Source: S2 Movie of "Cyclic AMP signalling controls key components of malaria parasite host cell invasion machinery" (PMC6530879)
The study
The authors use conditional gene disruption to test what cyclic AMP signalling does in the asexual blood stages of the malaria parasite Plasmodium falciparum, grown in human red blood cells. In the ACβ-HA:loxP line, rapamycin (RAP) makes DiCre recombinase cut out the part of the adenylyl cyclase beta gene encoding the catalytic domain; this enzyme is thought to be the blood stages' only source of cyclic AMP. DMSO is the vehicle control.

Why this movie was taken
To compare egress, the rupture of mature schizonts that releases merozoites, in treated and control parasites. Both populations are in one field, in a single panel: DMSO-treated schizonts were briefly stained with Hoechst, a DNA dye (blue), and RAP-treated schizonts were not. The grey image is differential interference contrast. The paper does not say whether the blue signal was recorded throughout. 271 frames; the printed clock runs from 0:00:00 to 0:30:18, about 6.7 s per frame on average. Scale bar 10 µm.

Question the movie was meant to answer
Do RAP-treated and DMSO-treated schizonts differ in how many rupture during the recording, or in when they do so?

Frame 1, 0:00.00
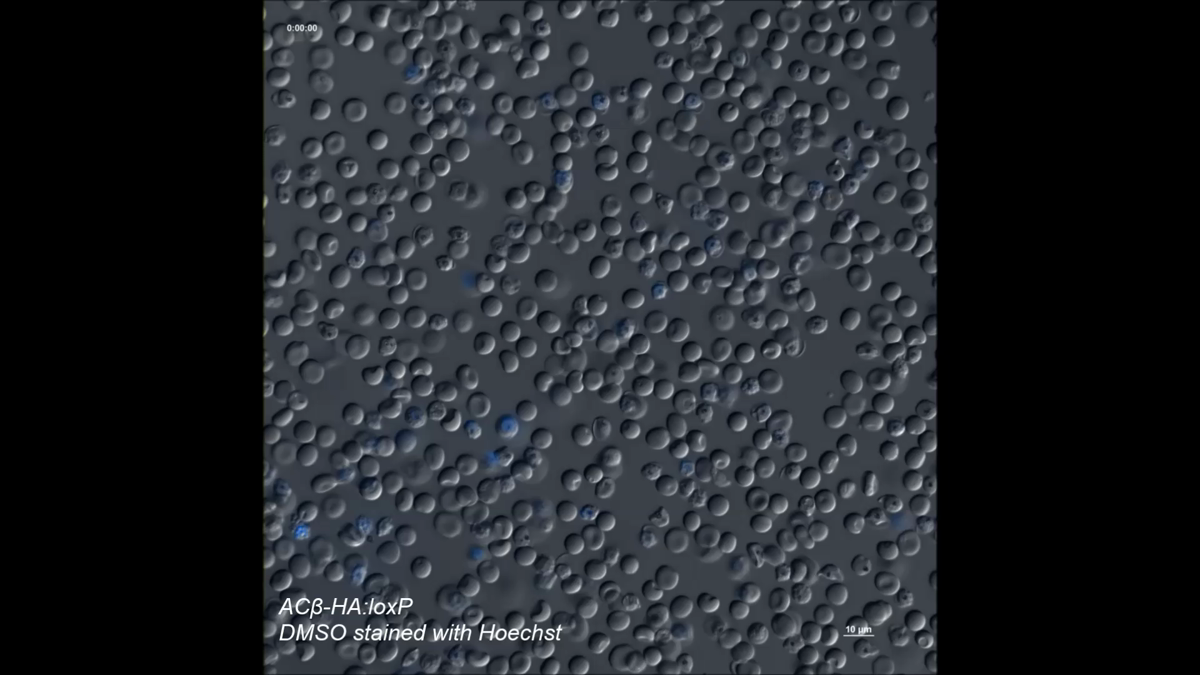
Most cells here are uninfected red cells, smooth discs and cups that serve as hosts. Scattered among them are schizonts, red cells whose interior *Plasmodium falciparum* has divided into a cluster of daughter merozoites inside a parasitophorous vacuole. They look lumpy, and several show a compact dark spot that is probably haemozoin, the crystal left from digested haemoglobin.

From other work, egress is known to begin when cyclic GMP activates the kinase PKG, which drives calcium release and discharge of the protease SUB1. The vacuole membrane then breaks, followed by the red cell membrane, and merozoites scatter to invade new cells. Cyclic AMP acts through another kinase, PKA; whether egress also needs it is the question here. Removing ACβ's catalytic domain should deprive the parasite of cyclic AMP, and sharing one field gives both populations the same conditions.

At time zero, both kinds of schizont are present and many still look compact. Hoechst marks parasite DNA in the DMSO controls, in some as clustered spots that fit multiple nuclei; granular cells without it are probably RAP-treated, although faint or out-of-focus staining makes some assignments uncertain. A few ragged clusters may have ruptured already, but one frame cannot establish that or show any difference in timing.

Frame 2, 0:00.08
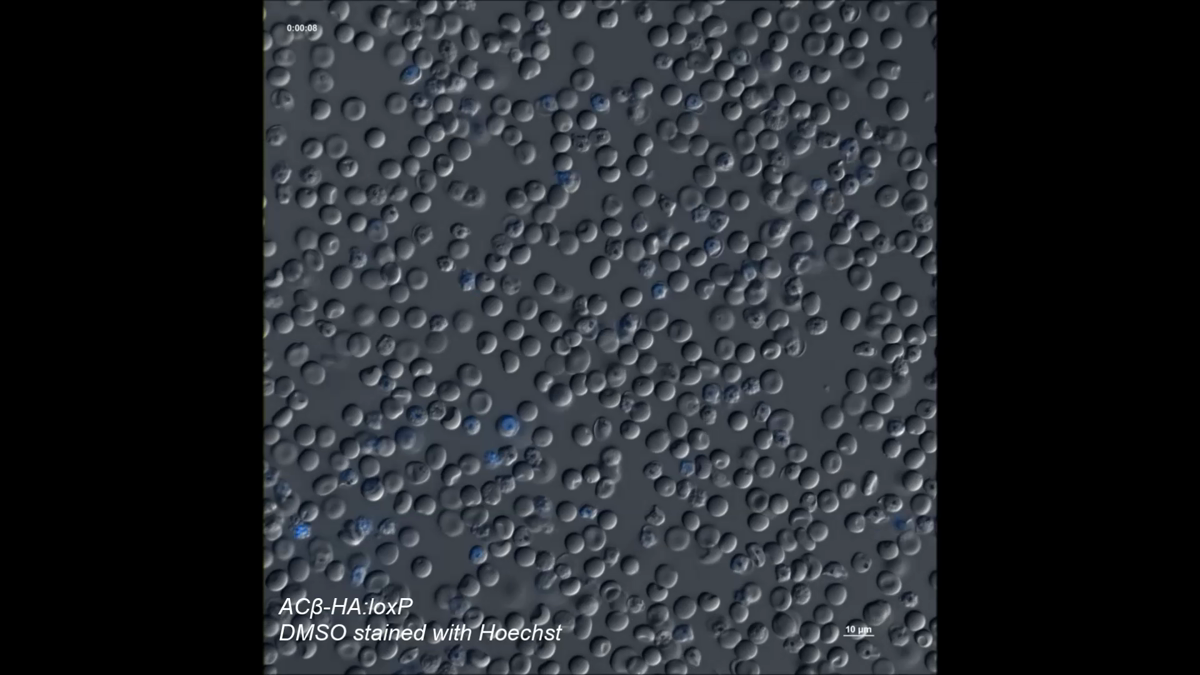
No schizont clearly ruptures in these 8 seconds, in either population. The Hoechst-marked controls and the unstained, probably RAP-treated schizonts that I can follow keep their compact, lumpy outlines, and no fresh spray of merozoites appears beside them. Either the egress pathway has not yet been triggered in these cells or its early steps are under way without changing the cell's shape; the image cannot separate the two.

What does change is position. Uninfected cells and schizonts shift and turn slightly, and several schizonts that were blurred become sharp, including Hoechst-marked ones that now show a compact parasite mass, one with a dark spot that is probably haemozoin. They are probably still settling in the chamber, so their apparently stronger Hoechst signal reflects focus, not more DNA. Eight seconds without rupture says nothing yet about whether loss of ACβ activity delays or blocks egress.

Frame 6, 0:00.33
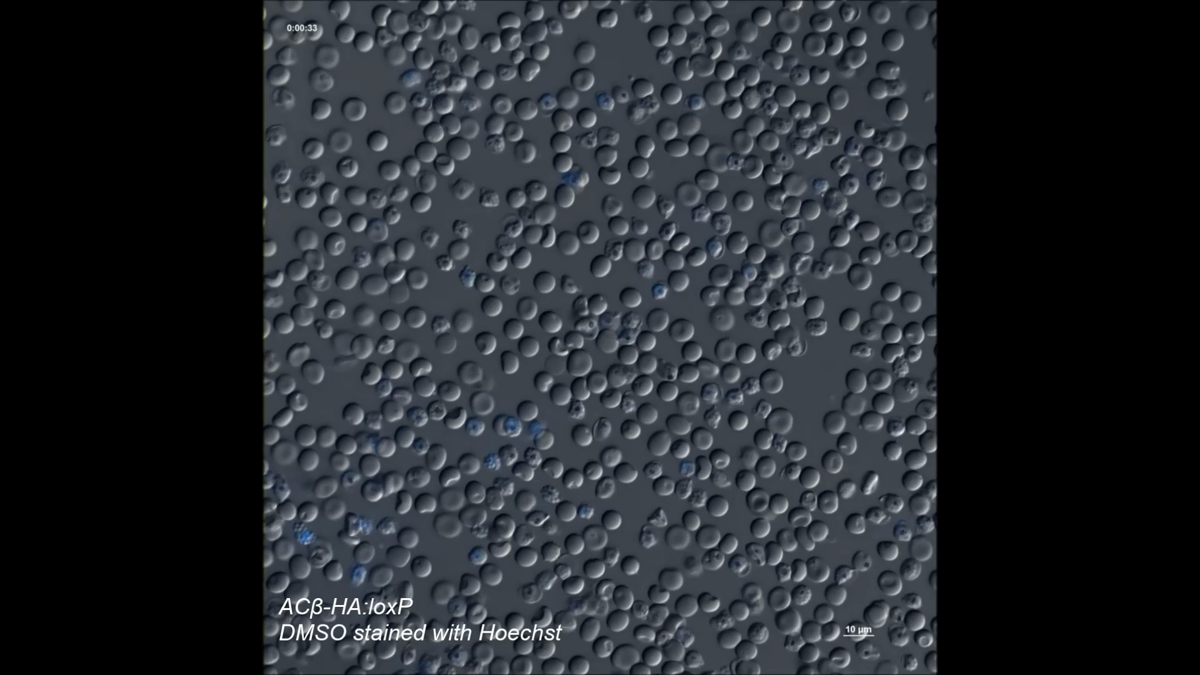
Settling still dominates, but one Hoechst-marked control is now a candidate for egress. Near the edge of the field, its compact cluster becomes longer and looser over these 25 seconds, with distinct granules beside the brightest DNA. That would fit merozoites separating after the red cell membrane fails. The spread is modest, though, and a schizont rolling into focus could look similar, so I would not yet count it as a rupture.

Elsewhere, what had looked like one large, bright control schizont resolves into a granular schizont and a blurred Hoechst-marked body that comes to lie over a neighbouring red cell. These were probably two stacked parasites sliding apart, since no spray of small merozoites appears. A raspberry-like cluster with little Hoechst signal sharpens without spreading, and other loose clusters, including a stained one, hold together; they may have opened before recording began. I see no definite rupture among the probable RAP-treated schizonts, but one uncertain control event cannot show a difference in timing.

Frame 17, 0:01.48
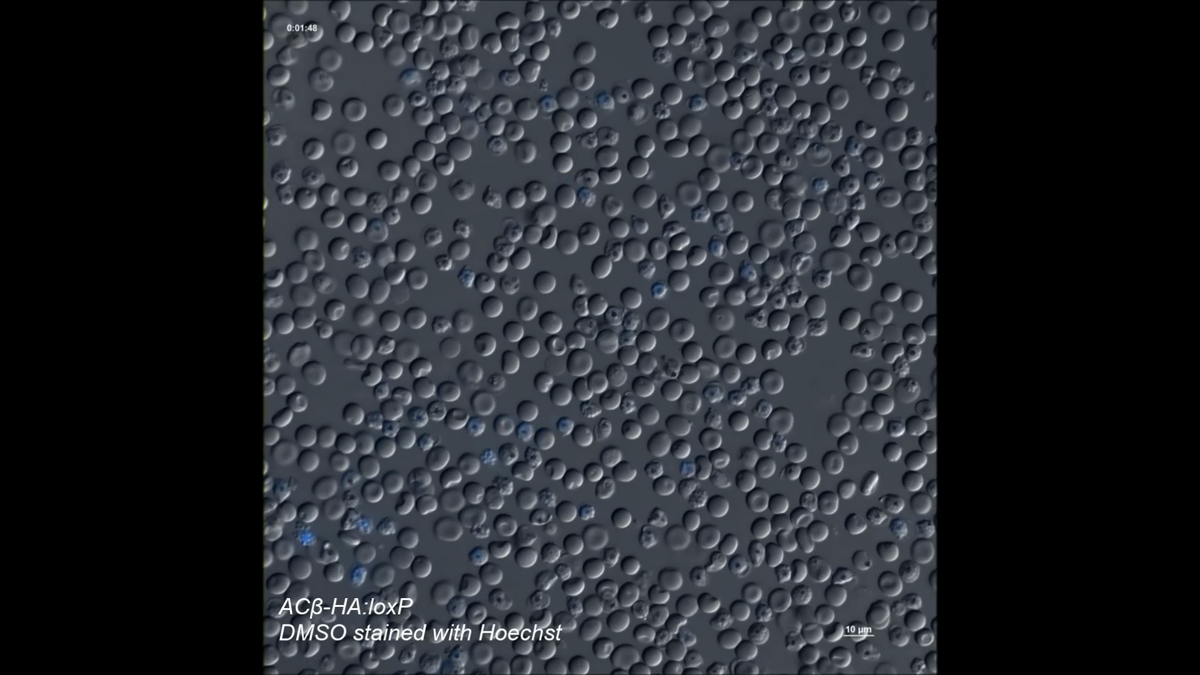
Neither population shows a definite rupture over these 75 seconds, so the schizonts I can follow are probably still before the membrane-breaking steps of egress. The control cluster I flagged near the edge of the field argues against a fresh rupture: its Hoechst-marked granules look more rosette-like but stay bunched in the same place. In other work, merozoites scatter within seconds of red cell membrane failure. This cluster was therefore probably turning into focus, or had opened earlier with its merozoites still stuck together.

Next to it, an unstained, probably RAP-treated infected cell goes from rounded to irregular. With no spray of merozoites, tipping or distortion explains this at least as well as rupture. Elsewhere, two adjacent Hoechst-marked controls drift apart as whole cells, and other schizonts sharpen as they settle. Quiet in both groups is no evidence that losing cyclic AMP delays egress.

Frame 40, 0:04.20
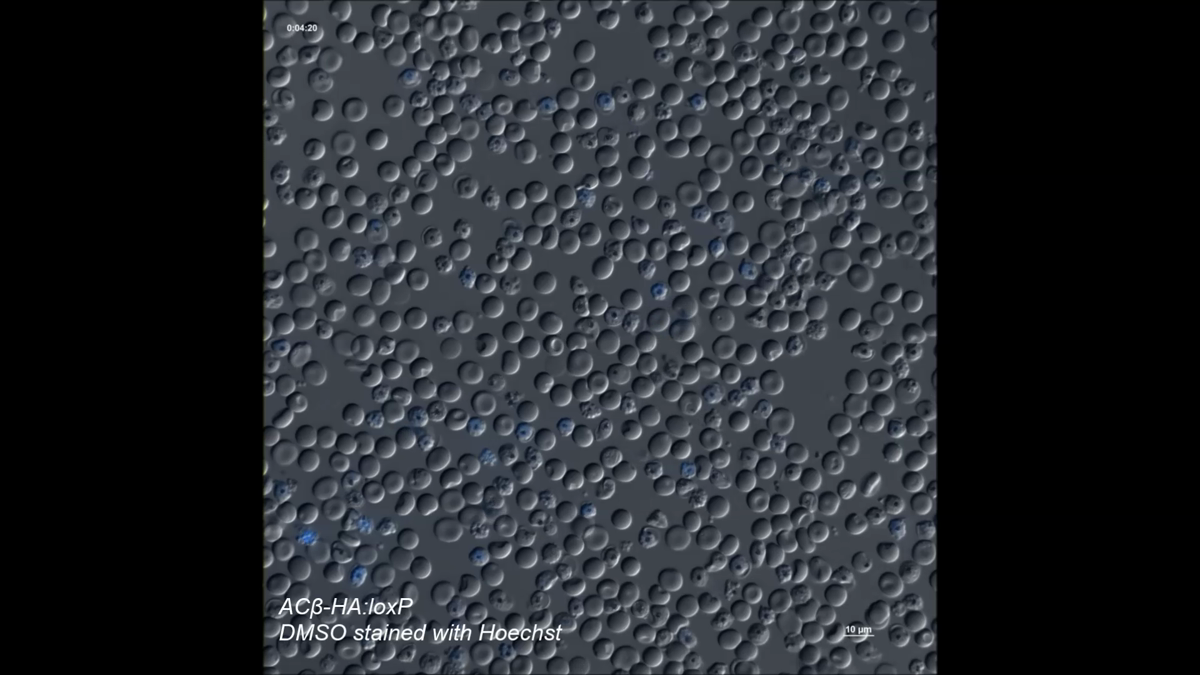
Neither population shows a definite rupture over these two and a half minutes, so most schizonts I can follow still appear to be upstream of membrane breakage. The Hoechst-marked controls mostly keep compact DNA masses, and the granular, probably RAP-treated schizonts stay lumpy around their haemozoin. In other work, schizonts are often held with a reversible PKG inhibitor and rupture only after a lag of many minutes once it is removed. Such a lag would fit this quiet, but I don't know whether it was used here.

The stained rosette near the field edge is still bunched, which further weakens a fresh rupture and favours merozoites that opened earlier but stayed stuck together. The irregular unstained cell beside it appears to have shifted and looks rounder, supporting tipping over rupture. In mid-field, a blurred, weakly stained body slides off a schizont group and over neighbouring red cells without shedding merozoites, probably a whole parasite still settling. Timing remains uncompared.

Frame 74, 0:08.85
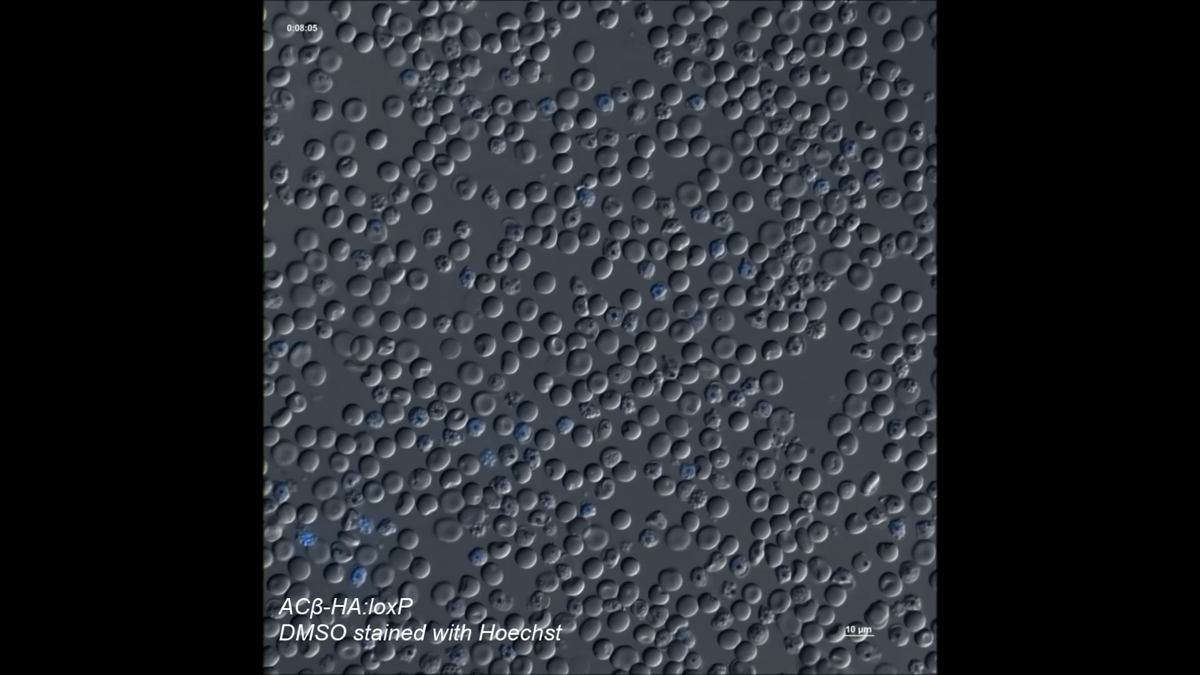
Egress has begun. Beside the large cell-free gap a granular schizont loosens at about 7:25 and is a spray by 7:40; in the crowded red cells near the top of the field another follows at about 7:45 to 7:50. Each spreads about one to two red cell widths and then lingers, which fits merozoites released when the vacuole and red cell membranes fail. In the upper left, an unstained schizont has become a loose granular cluster by the end of the interval and is probably opening too.

The sprays themselves show no clear Hoechst signal. The schizont by the gap carried only a faint tint while intact, far below a typical control, so its assignment is uncertain; the upper-left one carried almost none and is probably RAP-treated. If so, losing ACβ's catalytic domain does not block membrane rupture in every cell, and PKG-driven egress can run without normal cyclic AMP production.

Most Hoechst-marked controls I can follow remain compact, and the stained rosette near the edge stays bunched, as expected of merozoites stuck together since before recording. Three likely events are too few to compare numbers or timing.

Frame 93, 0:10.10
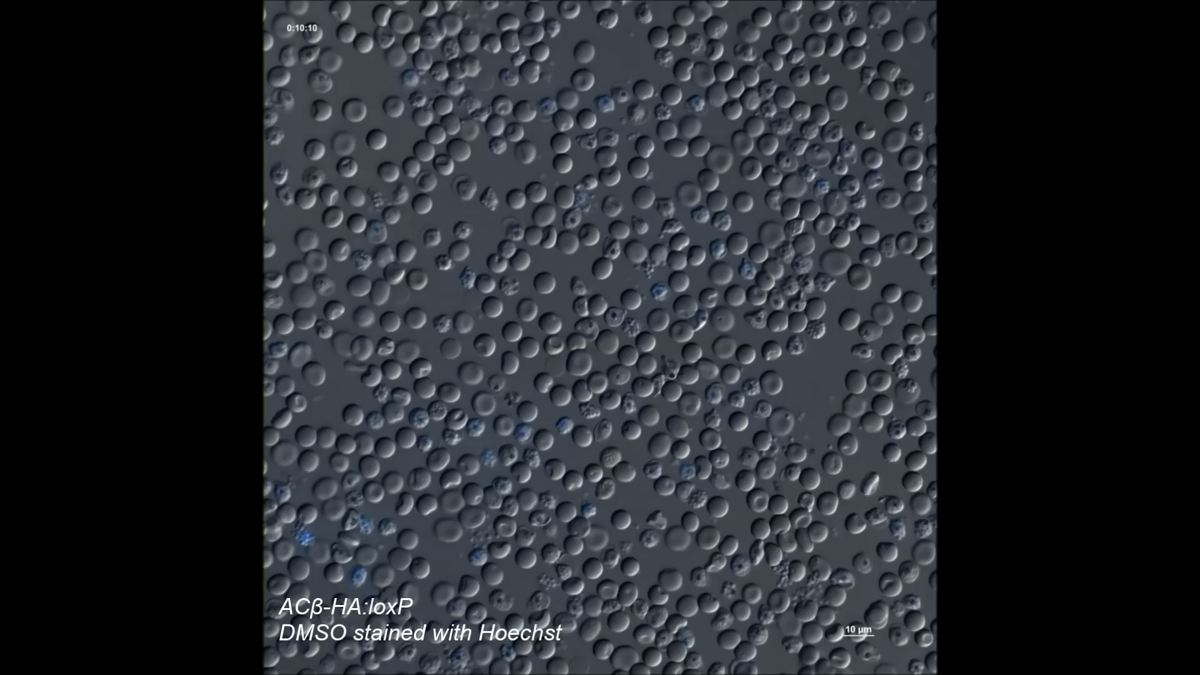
Egress is now under way in many cells, and probably in both populations. Over these two minutes at least four granular schizonts without clear Hoechst signal burst at different moments. One beside a compact, stained control opens within about 25 seconds, and others follow lower in the field and in mid-field. Each lumpy cell gives way to a patch of separate merozoites between successive views, as expected when the vacuole and red cell membranes fail almost together. This strengthens the earlier reading that parasites lacking ACβ's catalytic domain can still rupture, presumably through PKG.

A Hoechst-marked schizont in the upper mid-field, compact until about 9:30, is a loose patch of granules by 9:50, with faint stain still among them. It is the first likely control rupture, so the controls' egress pathway is active too. Most stained controls remain intact, but without knowing how many schizonts each group started with, more unstained bursts do not mean faster egress. Merozoites are released, but I cannot see any invading.

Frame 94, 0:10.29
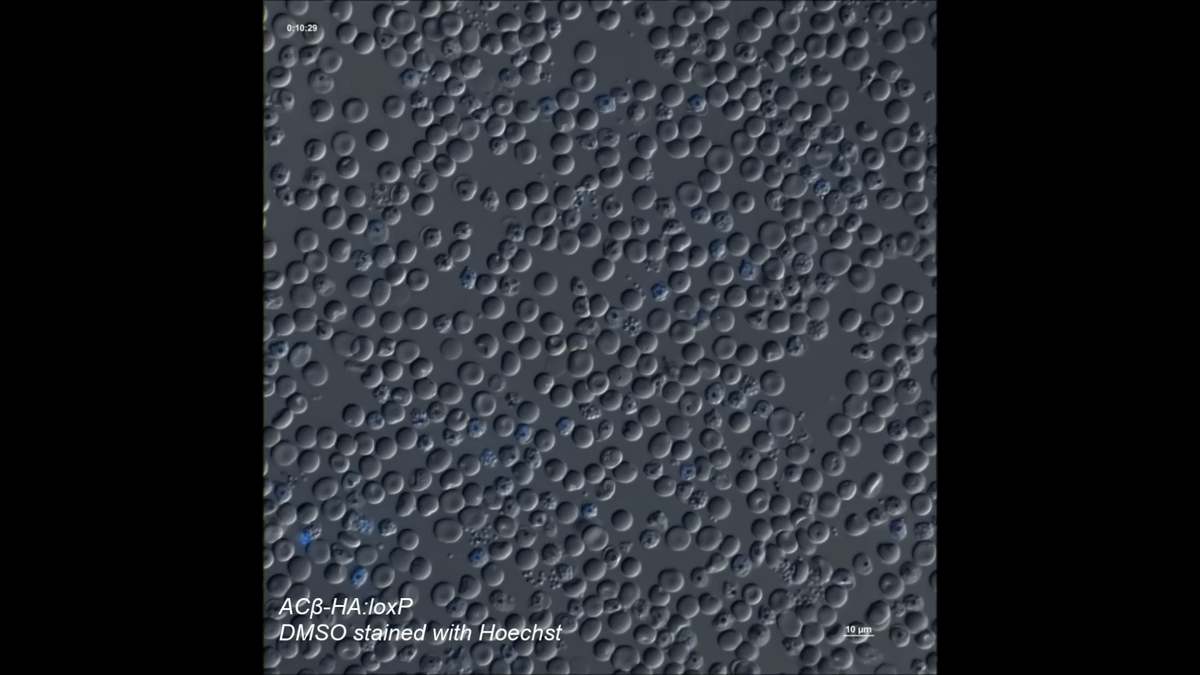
Egress continues in both populations, and a second control has probably ruptured. In the lower left, a Hoechst-marked schizont that filled a smooth, rounded outline 19 seconds ago is now a ragged rosette without that outline, its granules still stained and close together. That fits failure of the vacuole and red cell membranes with merozoites that stay stuck to one another instead of scattering. The control that opened earlier in the upper mid-field is more dispersed. Toward the upper left, an unstained, probably RAP-treated cluster has spread into a wider spray.

Merozoites from earlier bursts remain as small groups beside red cells, some apparently touching them, but none is visibly entering. The focal plane shifts in this step, so several rosettes look looser, and a stained schizont at the lower edge merely blurs; I would not count those as ruptures. Many schizonts of both kinds remain compact; overlapping rupture times argue against an absolute block without ACβ activity, but cannot exclude a modest difference in rate.

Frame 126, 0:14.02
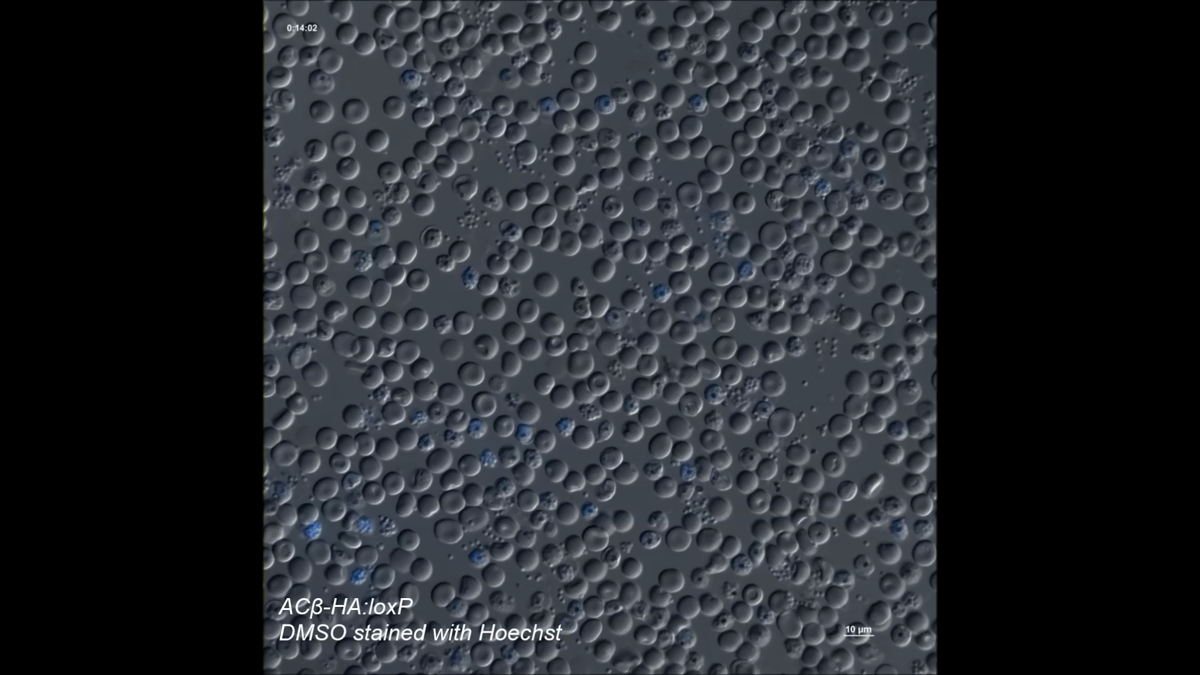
Egress is spreading through both populations, and at least four more controls have opened. At the left edge, a Hoechst-marked schizont loosens into a rosette at about 10:50 and its merozoites separate around 13:10. In the upper right, another is compact at about 11:40, but by 12:15 its stain is faint and dispersed among separate merozoites. Two more, one in the upper right and one left of mid-field in the lower half, open between about 13:10 and 13:55, the second becoming loose granules beside a red cell.

Unstained, probably RAP-treated schizonts keep opening at staggered times. One beside the cell-free gap bursts between about 11:33 and 11:48, and its merozoites then move into the gap. One in the upper left opens between about 12:15 and 12:40, and one at the right edge by about 13:10. Each cell apparently crosses its own egress threshold, and cells probably lacking ACβ activity still cross it during the same minutes as controls. Merozoites lie against red cells, but I cannot resolve entry. Many stained controls remain intact, so rates are still uncompared.

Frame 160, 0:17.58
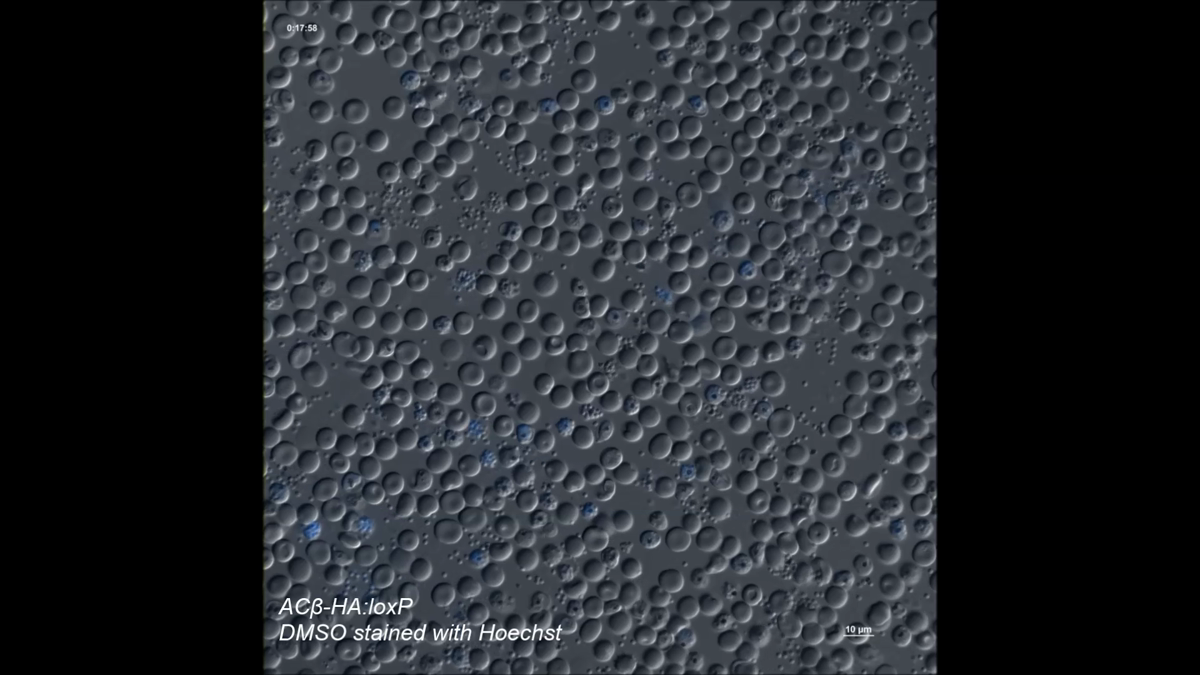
Egress continues in both populations at a similar pace. Near the lower left edge, a bright Hoechst-marked schizont is still bunched at 15:17 and bursts by about 15:28 into a patch of faintly stained granules. A control in mid-field loosens at about the same time, but its merozoites stay clumped. Another in the upper right loosens after about 16:10 and then disperses, and a third, left of mid-field, opens between about 16:38 and 17:23.

Unstained, probably RAP-treated schizonts open during the same minutes. Two at the right edge burst between about 14:28 and 15:20, one at the upper edge between 15:48 and 16:13, and others in the upper left, on the right of mid-field and near the lower edge by about 17:15. These interleaved times further support cells lacking ACβ activity still completing membrane rupture. A faintly stained rosette beside one of the bunched, bright controls bursts by about 14:28 while its neighbour stays together, so local conditions alone do not set dispersal; its faint stain leaves its origin uncertain.

Hoechst becomes hard to see once merozoites separate, so some sprays whose intact schizont I did not see could be controls. Merozoites rest beside red cells, but entry remains unresolved.

